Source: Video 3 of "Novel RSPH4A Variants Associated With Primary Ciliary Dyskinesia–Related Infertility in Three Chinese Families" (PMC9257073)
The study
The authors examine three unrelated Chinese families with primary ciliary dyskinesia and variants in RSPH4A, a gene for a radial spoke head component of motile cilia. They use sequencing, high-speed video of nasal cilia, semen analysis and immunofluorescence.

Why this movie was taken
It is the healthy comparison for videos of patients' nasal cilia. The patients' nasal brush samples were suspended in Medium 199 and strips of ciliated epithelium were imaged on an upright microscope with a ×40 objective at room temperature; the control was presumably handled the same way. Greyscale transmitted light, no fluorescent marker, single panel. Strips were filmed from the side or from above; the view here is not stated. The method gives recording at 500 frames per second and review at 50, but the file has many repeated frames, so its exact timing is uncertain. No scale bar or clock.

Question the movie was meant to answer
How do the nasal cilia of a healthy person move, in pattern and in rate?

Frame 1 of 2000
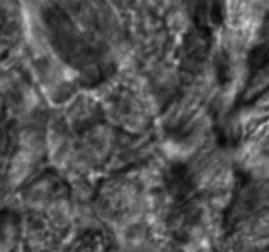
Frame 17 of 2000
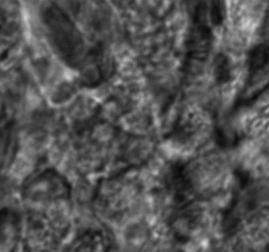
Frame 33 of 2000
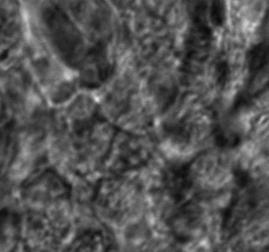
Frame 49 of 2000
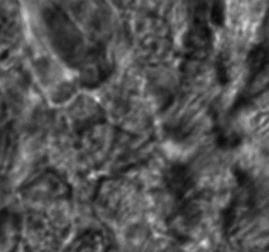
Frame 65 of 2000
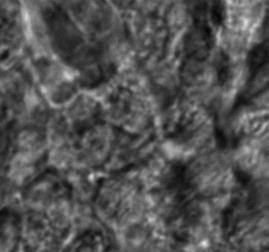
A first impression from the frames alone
Presumed healthy epithelium as a mosaic of cells with stable, different beat rates. Seen: each cell or small group repeats its streak-to-grain cycle at its own steady pace, about 39, 34, 31, 30 and 27 cycles per 2000 frames, so relative phase between touching cells slips by whole beats. Known: cilia can synchronise through fluid, and frequency patches occur in other ciliated tissues. Inference: in thin culture medium the coupling between these cells is weaker than their intrinsic rate differences, so the cell is close to being the unit of synchrony. A single control frequency would therefore depend on which cell was measured, which matters for diagnostic comparisons. Ratios do not need the true frame rate.

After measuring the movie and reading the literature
Healthy nasal cilia beat in frequency patches
In one short movie taken to be healthy nasal lining, neighbouring patches of cilia beat at different, mostly steady rates; whether a patch is one cell or several cannot be settled here, and such patchworks are already known in airway and fish-nose cilia.

Untested first: this file has no membrane marker, focal series, viscosity change or second healthy sample, so neither cell identity nor the cause of the pattern can be established.

What is seen is a mosaic. In the single presumed control movie, patches of cilia run at different rates, mostly between about 16 and 39 cycles per 2000 file frames. Of 83 pairs of measured sites in differently named patches, 79 drift apart by more than one beat; the fast patch gains about eight beats on its 30-cycle neighbour. Two of three transects across edges step from one rate to the other without an intermediate rate; the third could not resolve the question. Rates are mostly stable between halves, with a median change of half a cycle, though about a tenth of pixels shift by 6.5 or more. Drift is negligible and the two timing jumps are global.

The first reader's cell-as-unit reading is undecided. Three of three sites in apparently separate outlines keep the same rate, slipping at most 0.3 beat, which favours a domain wider than a cell. Against that, outlines were judged by eye, cilia lean over neighbours, and the record is too short to separate locking from chance equality. Only four of eight same-domain pairs are strongly locked, and the far end of that domain is weakly related to the rest. Edges follow dark lines slightly but not lines in general. Weak fluid coupling is an inference this movie does not test.

Both patient movies contain drifting regions, one of them noisily. Their distant sites are more often phase-related: 49% and 31% of pairs at 50-80 px against 7%. But Video 2's rates are as dispersed as the control's, correlation length shows no difference, and the patient images are less sharp. With one control field this says nothing secure about genotype.

The source paper gives one mean rate per person and a cartoon of the beat, in Figure 2. The phenomenon itself is known: zebrafish nose shows stable frequency patches, cells matching their patch, coherence beyond a cell's width and enlargement by methylcellulose, and human airway cultures show patchy rate maps with a measured patch size. In this one field the rate read depends on the spot: 23 to 33 across the middle half of grid sites, 23 to 39 at chosen well-tracked sites. That is a useful caution, not a new finding.

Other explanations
1. Time-base or encoding artefact. Against: global faults cannot make regions differ; drift and repeats checked. 0.02.
2. Overlapping focal layers or overhanging cilia. For: second/first peak above 0.5 in 22% of active pixels, mainly along edges. Against: interiors are mostly single-peaked and neighbours keep different peaks. No focal series, so not excluded locally. 0.1 as main cause.
3. Smooth gradient cut up by peak-picking. For: rates creep from 29.9 to 31.3 in the central domain, and the 33/31 transect is unresolved. Against: 2 of 3 transects have no intermediate peak. 0.05 for the whole mosaic.
4. One cell, one rate as the usual unit (first reader). For: the 39 domain could be one to two cells plus overhang; edges lie on dark lines slightly more than shifted copies (p = 0.012). Against: p = 0.09 for lines in general, 0.48 for bright lines and 0.8 for low mean brightness; the three-outline domain. Not decidable; 0.35.
5. Uneven cell state or brushing damage spreads the rates. Not testable; compatible with the best explanation.
Rivals 4 and 5 concern unit or cause and do not compete with the existence of domains.

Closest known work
Nearest: PMC9940908 (opened), zebrafish nose. Heterogeneous rate in stable patches; a single cell matches its patch better than the rest; local not global synchrony; coherence about 20 um, wider than a cell, which its authors call indirect proof of crossing cell borders; methylcellulose enlarges domains. Differs in species and preparation.
PMC13672628 (opened): human airway ALI cultures; patchy rate map and frequency correlation length; healthy and RSPH4A compared by rate and wavelength. It reports only weak relation between frequency patches and spatial coordination, which counts against explaining coordination loss by rate differences alone.
PMC6467870 (opened): coordination length in human ALI, reduced by washing off mucus.
PMC10394421 (opened): pixelwise frequency maps in airway cultures.
PMC11354199 (opened): RSPH4A software comparison, one ROI per sample.
PMC11444503 (opened): several frequencies in non-metachronous human bronchi.
PMC8827335 (opened): only a reference-list hit.
Left as new: nothing of principle; only a description of this one brushed nasal field.

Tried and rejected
First full-length FFT ran out of memory; replaced by a direct transform. Raw argmax maps mixed fundamental and harmonic, so a combined score was used. Of the border-alignment metrics, dark ridges (p = 0.012) and low motion (p below 1/500) were positive; all ridges (0.088), bright ridges (0.48) and low mean (0.8) were not. Low motion at edges is expected from weak signal there and shifted copies are a crude null. Motion-energy phase maps were too mixed to read. Autocorrelation length did not separate movies. Numerical Gaussian blur did not make the control look uniform, but three-dimensional defocus was not modelled. No surrogate null for PLV was run.

